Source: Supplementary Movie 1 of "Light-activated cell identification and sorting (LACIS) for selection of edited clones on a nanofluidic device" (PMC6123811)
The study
The authors electroporate primary human T cells from healthy donors with Cas9 ribonucleoproteins targeting CXCR4 plus a short single-stranded DNA repair template, then handle, culture, stain and export the cells using a nanofluidic chip.

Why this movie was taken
It documents the cell-loading step for putatively edited T cells (a separate movie covers control cells). It is a single brightfield view, with no fluorescent marker. The chip has a main channel, where cells are imported and flow is then stopped, and NanoPens, 0.5 nL chambers that open onto it. Software selects cells, and patterned light on a photosensitive substrate, with voltage applied, creates a local force that repels cells. Square light "cages" (white squares when visible) are used to act on cells; nominal cage speed is 8 µm per s. Loading was done 1 or 4 days after electroporation; which applies here is not stated. Images every 3 s; 17 frames. No scale bar or clock is seen in the frames checked.

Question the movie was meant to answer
How do cells in the field behave when the light patterns are applied, and where does each end up?

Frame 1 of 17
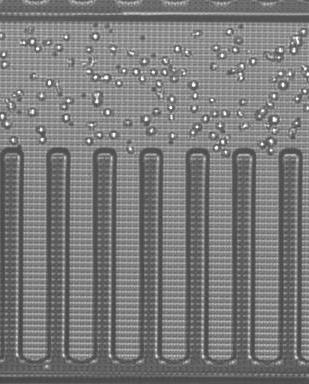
These are primary human T cells, electroporated with Cas9 ribonucleoprotein against CXCR4 and a repair template. Each cell probably carries its own editing outcome, so isolating single founders is the way to obtain clones of one genotype. Brightfield cannot show which cells are edited.

T cells in suspension are small, round and non-adherent, so they can be pushed without first being detached. Where light strikes the photosensitive substrate under voltage, the electric field becomes locally stronger and uneven. A cell that polarises less than the medium around it is driven away from the strong field (negative dielectrophoresis; the same principle pushes cells in ordinary culture medium on a phototransistor chip, PMC4778053). The insulating membrane of an intact cell, together with salty medium, probably produces that contrast here. A square of light can therefore herd a cell into a NanoPen, where it is sheltered from channel flow while nutrients diffuse in. The test is which cells follow their cages and where they end up.

At present the population is unsorted: a hundred or more bodies lie scattered through the main channel, a few at the pen mouths, and the pen interiors look empty. No cages are visible. Many cells are round and strongly refractile, as intact lymphocytes usually are; others are dim, irregular or clumped, probably dying cells and debris, perhaps from electroporation. The compact, unstreaked outlines fit stopped flow, though one frame cannot prove it.

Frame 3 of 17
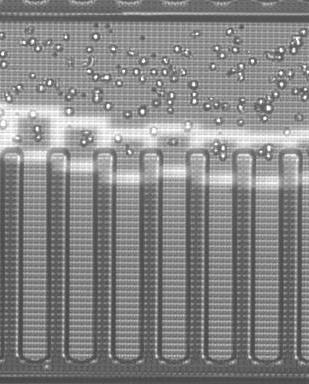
The T cells stay put until the cages come on, so flow has indeed stopped and the later movement is driven by light. The first cage appears alone at 3 s, over the partly visible pen at the far right: the cells beside it are pushed aside by up to about a cell diameter, while the rest of the channel stays still. By 6 s cages span the other pens, and nearby cells respond according to which side of the light wall they are on. Enclosed cells are pushed together into tight groups, while many just outside are displaced back into the channel. Cells in the upper channel barely move, as expected of a repulsion that falls off steeply beyond the light edge.

Several bodies lie on the lit bars themselves. They may be balanced between opposing forces, stuck, or weakly polarisable because their membranes are leaky; brightfield cannot separate these.

Most cages hold two or more bodies, with three in the second and sixth complete pens and four in the fifth, so single founders are not yet isolated, and debris may travel with a cell. The enclosed cells have reached the pen entrances at most; none is deep inside.

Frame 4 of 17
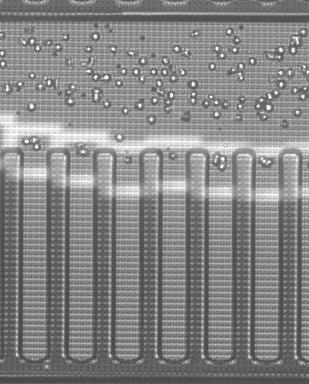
The advancing light walls now push the trapped T cells through the pen mouths, and the cells roughly keep pace, travelling one to one and a half cell diameters in 3 s. That speed suits passive transport by the light-induced force; T cell crawling would be far too slow, averaging about 5 µm per minute for activated human T cells on an adhesive ICAM-1 surface (PMC3428288). The tight groups at the two rightmost complete pens move in together, and the small bodies in the two pens beside them are now just inside. The two leftmost groups lag at their entrances.

Most bodies that sat on the lit bars are now back in the channel, so they were not firmly stuck, as I had allowed; they were probably near a force balance that tipped as the wall advanced. One has barely moved and remains at the trailing edge. Another seems to have joined the leftmost pair, making three, so capture is still not clonal. Several captured bodies look dimmer, which could be a change of focus rather than damage.

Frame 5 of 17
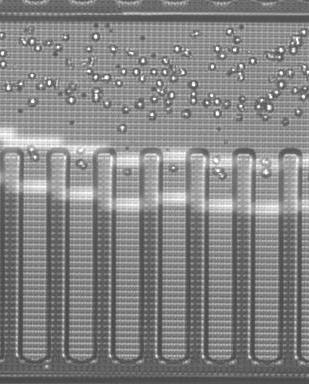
The light walls now carry captured T cells through the mouths of all six complete pens, but the cells no longer respond uniformly. The leading bodies are pushed on at roughly wall speed, while in three pens a companion drops behind onto the trailing light bar. In the two rightmost pens the laggard has hardly moved as the bar caught up with it. Weak repulsion, drag on the substrate or the group's spacing could each explain this. So could lifting: in bead work with light-patterned fields, particles caught over the lit pattern were pushed upward, lost focus and escaped (PMC11914063). A laggard could still slip back out, but touching companions still travel together in the second and fifth pens. In the leftmost pen only two of three bodies remain distinct.

The cell I left at the trailing edge has been repelled into the channel, so it was not stuck.

The body in the fourth pen has regained a bright centre, favouring a focus change over damage. Its neighbour remains dim yet travels just as far, so brightness does not predict transport.

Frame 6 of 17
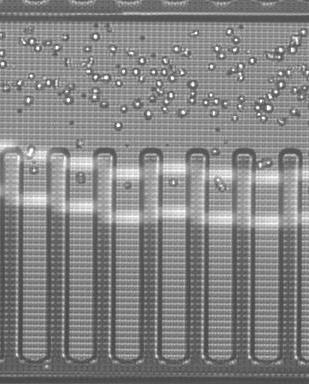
The light walls now sort the captured T cells into those carried deeper and those left behind. In the middle four complete pens, the enclosed bodies advance about as far as the wall, nominally 24 µm in 3 s. In the second and fifth pens, the laggards slip across the trailing bar and back to the pen mouths. Once a body is behind that bar, the same repulsion pushes it outward. The leftmost pen also leaves a body on or behind its bar while its companion advances.

The rightmost cage has lost all its bodies and looks empty. Two lie side by side just inside the mouth, and the third of the original group is probably hidden against them. Its leader had already fallen back to the inner edge of the bar, so the advancing wall overran it; drag or contact within the group could have held it back.

Losing laggards moves several pens toward single occupancy, but the fifth probably still holds three of its four bodies, now in a line of overlapping outlines, and the second an elongated body, probably its touching pair. Channel cells nearest the pens drift sideways, mostly by under a cell diameter, so some slow current or light-induced flow may persist.

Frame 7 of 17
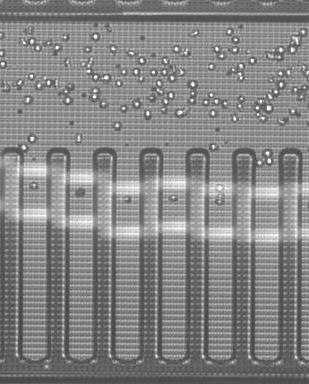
The light walls now finish separating the leftmost group: one T cell rides deeper, slightly further than its wall moves, while the bright body on the trailing bar is thrown back into the channel and separates into two. All three bodies counted there earlier are thus accounted for, leaving one captured. A much smaller dim body, perhaps debris, is left behind the bar just inside that mouth. The third and fourth pens also carry single bodies inward at roughly wall speed.

In the fifth pen the line of bodies has swung along the pen's axis, its rear member on the trailing bar and probably two touching cells ahead of it. The rear one could be lost next, as earlier laggards were. The second pen's elongated body now looks like one dim, round shape. Since nothing more has been shed from that pair, two overlapping cells are likelier than one.

At the rightmost mouth the three bodies of the original group are now separate and visible.

Ejected bodies look bright while several captured ones stay dim. The field may lift cells slightly out of focus, so dimness alone does not show poor viability.

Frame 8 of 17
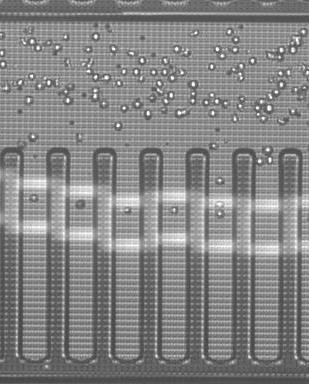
The light walls now split the fifth pen's group of three. The rearmost T cell has crossed the trailing bar and been pushed back toward the mouth, while another sits on the bar and a third leads just ahead of it. When cells line up along the direction of travel, the rear ones meet the wall first and are exposed to being lost; the one now on the bar may follow, but one cell could still remain.

In the first four pens, single bodies move inward by nearly as much as their walls, about nine tenths of the wall's step. This steady following fits repulsion balanced against fluid drag. The second pen's body stays round but dim, so two overlapping cells remain possible.

Bodies ejected earlier now shift only slightly, as expected once the wall has moved away. One outside the leftmost pen has turned dim, so ejected bodies are not consistently bright, and focus remains a likely explanation.

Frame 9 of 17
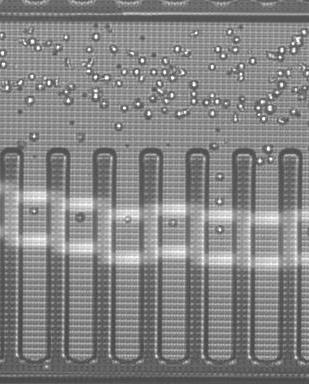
The light wall has now cut the fifth pen's group down to one T cell in the cage. The bar has passed over the body that sat on it, leaving it just outside and less than half a cell diameter nearer the mouth, while the leader moves inward by about a fifth more than its wall. As the wall came between the touching cells it probably repelled both, but most of the new gap comes from the leader's advance. The body shed earlier also drifts slightly outward.

Five of the six cages now hold one visible body each and the sixth is empty; the fifth pen itself still contains the two shed cells. In the first, second and fourth pens the bodies keep pace with their walls, but the third pen's cell advances only about two thirds as far and now lies against the inner edge of its bar. Extra drag or weaker repulsion could explain this, and it is now the one most likely to be lost.

The second pen's body still looks broader than its neighbours: an enlarged, activated T cell, defocus or two stacked cells are all possible.

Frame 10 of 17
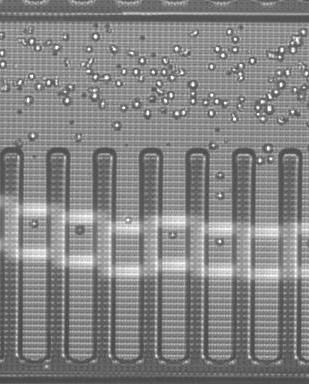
The third pen's T cell, which I flagged as most at risk, has now lost its place in the cage. It barely advances while the light wall takes a full step, so the bar passes it and leaves it bright on the outer edge. Repulsion should now push it toward the mouth. Weak repulsion, surface drag or a position higher above the substrate, where the field gradient is weaker, could each explain this.

The single bodies in the first, second, fourth and fifth pens advance with their walls, so four cages still hold one visible body each.

In the fifth pen, the last expelled cell travels outward by almost half a wall step, while the one nearer the mouth moves only about a tenth of a step, fitting a force that fades with distance. Both remain inside the pen, so a single occupant in the cage does not yet make this pen clonal.

The fourth pen's cell looks slightly brighter. A dim body outside the second pen regains a bright centre for the second time, well away from the light; its elongated, changing outline suggests an irregular body tumbling. Turning as well as focus can therefore alter brightness without damage.

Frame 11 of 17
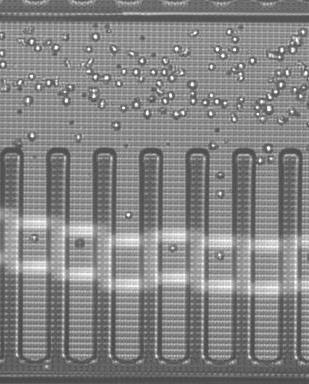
The third pen's T cell is now clear of its cage, repelled from the outer face of the light wall. It moves toward the mouth by about two fifths of the distance the wall travels deeper, so that cage is empty. This resembles the recoil of the fifth pen's last expelled cell, showing that the cell still responds to the field. That makes weak repulsion or firm sticking less likely reasons for its loss, and extra drag or height above the substrate more plausible. It is still about a third of the way in and the only visible body in that pen, so losing the cage has not yet cost the pen its single cell.

The cells in the first, second, fourth and fifth pens keep up with their walls; the fifth pen's is about halfway in. Its two shed companions have nearly stopped, as expected for a short-range force with the wall receding, so that pen still holds three cells. The second pen's body is a faint, broad disc, which fits defocus but could also hide two overlapping cells.

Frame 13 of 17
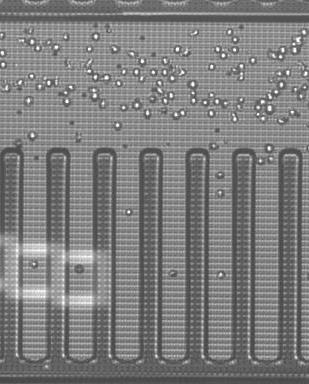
The fourth and fifth pens' T cells have been carried to their drop-off depth and released, as their cages are now off. Both sit almost level, nearly 60% of the way in. They kept pace with their walls at first, then in the last 3 s the fifth pen's cell moved less than half as far as the fourth's. The fourth's wall had further to go, so each cage probably switched off at a common depth. The empty third and sixth cages have gone too.

The first and second pens' cells still ride inward by a full wall step every 3 s; their walls lag in depth, so release may follow soon.

The third pen's escaped cell drifts slightly outward, by well under a cell diameter, then nearly stops, and the fifth pen's shed pair stays put, so that pen still holds three cells. The fourth's cell now looks dimmer and oval with a slanted bright streak, perhaps rotation or refocusing after release; a shape change by the cell itself cannot be excluded.

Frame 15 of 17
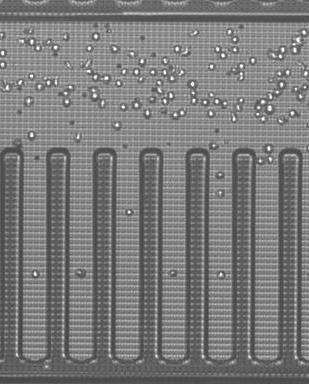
The light walls have now delivered the first and second pens' T cells and let them go; their cages are off by 39 s. Within that 3 s the cells moved about three quarters and one third of a wall step deeper, reaching almost the same level as the fourth and fifth pens' cells, which supports a common drop-off depth. Once released they barely move, as expected for small cells in still, viscous medium with no driving force.

The first pen's cell brightens and looks oval just after its cage goes off; the fourth's also turned oval but dimmed at release. Refocusing or turning as the field disappears now seems likelier than an active shape change. The second pen's body shows an off-centre bright spot beside a darker rounded lobe, so two overlapping cells become more plausible, though one tilted cell is still possible.

The first and fourth pens each show one deep cell, the third one shallow cell, the fifth still three; the sixth has bodies only around its mouth.

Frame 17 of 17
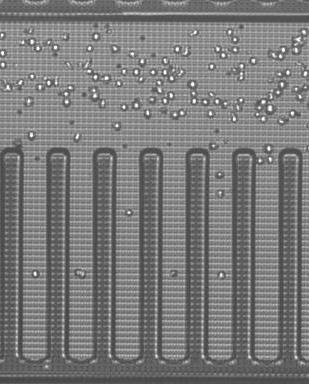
The T cells now rest where the light left them, with no cages visible. Over 6 s the deep cells shift by no more than a small fraction of a cell diameter, and the third pen's escaped cell and the fifth pen's shed pair also stay put. Brownian motion of cells this size is negligible over seconds, and any crawling would be too slow to show.

The second pen's body now resolves into two adjacent bright lobes. Two touching bodies were carried into this pen together and neither was seen to leave, so two cells, long hidden by overlap or defocus, are more likely than one. A division beginning and progressing this far in seconds is improbable, but a single irregular cell remains possible. The first pen's cell stays bright and slightly oval, while the fourth's has dimmed, in keeping with passive turning or refocusing.

The first, third and fourth pens therefore each appear to hold one cell, the second probably two and the fifth three; the sixth has bodies only at its mouth. A small dim body, perhaps debris, also remains just inside the first pen. Single occupancy makes clonal growth possible, but survival, editing and retention under renewed flow remain untested here.

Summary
T cells here move passively: light on the photosensitive substrate under voltage makes the local field strong and uneven, the cells, probably because they polarise less than the medium, are repelled from it, and fluid drag sets how well they follow. At 0 s a hundred or more bodies lay in the channel and the pens looked empty. The first cage, at 3 s, moved only the cells beside it. By 6 s, cages enclosed groups at the pen mouths and displaced nearby cells into the channel. From 9 to 12 s the walls carried groups through the mouths. Between 12 and 24 s most companions slipped across the trailing bars and were left behind or repelled outward; the sixth cage lost its group of three by 15 s, and the third lost its cell at 27–30 s. Followed cells kept close to their walls, nominally 24 µm per 3 s. Cages were gone from the third to sixth pens by 36 s and from the first two by 39 s, leaving four pens with deep cells at nearly one level. These barely moved through 48 s.

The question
The movie answers it partly. Cells inside cages are pushed inward, cells behind a bar are pushed outward, and distant channel cells barely move (frames 3–11). Frame 17 shows where they end up: one deep body in the first and fourth pens, probably two touching cells in the second, one shallow escapee in the third, one deep and two shallow in the fifth, and bodies only around the mouth of the sixth. A small dim body, perhaps debris, also sits just inside the first pen. Overlap and focus make the second pen's count uncertain, though two touching bodies entered it together. The movie cannot show which cells are viable or edited, or whether they grow into clones.

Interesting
Companions in one cage are often lost one by one, as in the fifth pen, which began with four bodies and kept one in its cage (frames 5–10). The paper's control-cell movie shows the same stepwise loss, and one cage there also loses its whole group, so editing is not needed to explain it. Position in the group probably matters, but differences in size or membrane capacitance could add to it, and bodies over a lit bar may be lifted and passed, as beads are in related devices (PMC11914063). I am confident that the loss is real, but unsure of its cause. Caging single cells of measured size and activation state would test this.

Small dim bodies remain in the channel strip beside the pens that most bright cells have left (frames 5–17), and the control movie has them too. They may be dying cells or debris that respond weakly; dead monocytes in a low-conductivity buffer showed very weak repulsion or none (PMC5713632), though the medium here probably differs. Confidence is low, since other dim bodies travelled well in cages. A membrane-integrity dye and varied field frequency would test it.

Captured cells often look dim or diffuse. After release the first, second and fifth pens' cells brighten and the second shows two lobes, and the third's brightened on escape, but the fourth's dims and turns oval. The field may lift or rotate cells, hiding doublets until it is off. An irregular ejected body outside the second pen also flickers far from the light, so tumbling alone can do some of this. I am moderately confident at most. Focal stacks with a nuclear dye, with the field on and off, would separate this from shape change and give true cell counts.

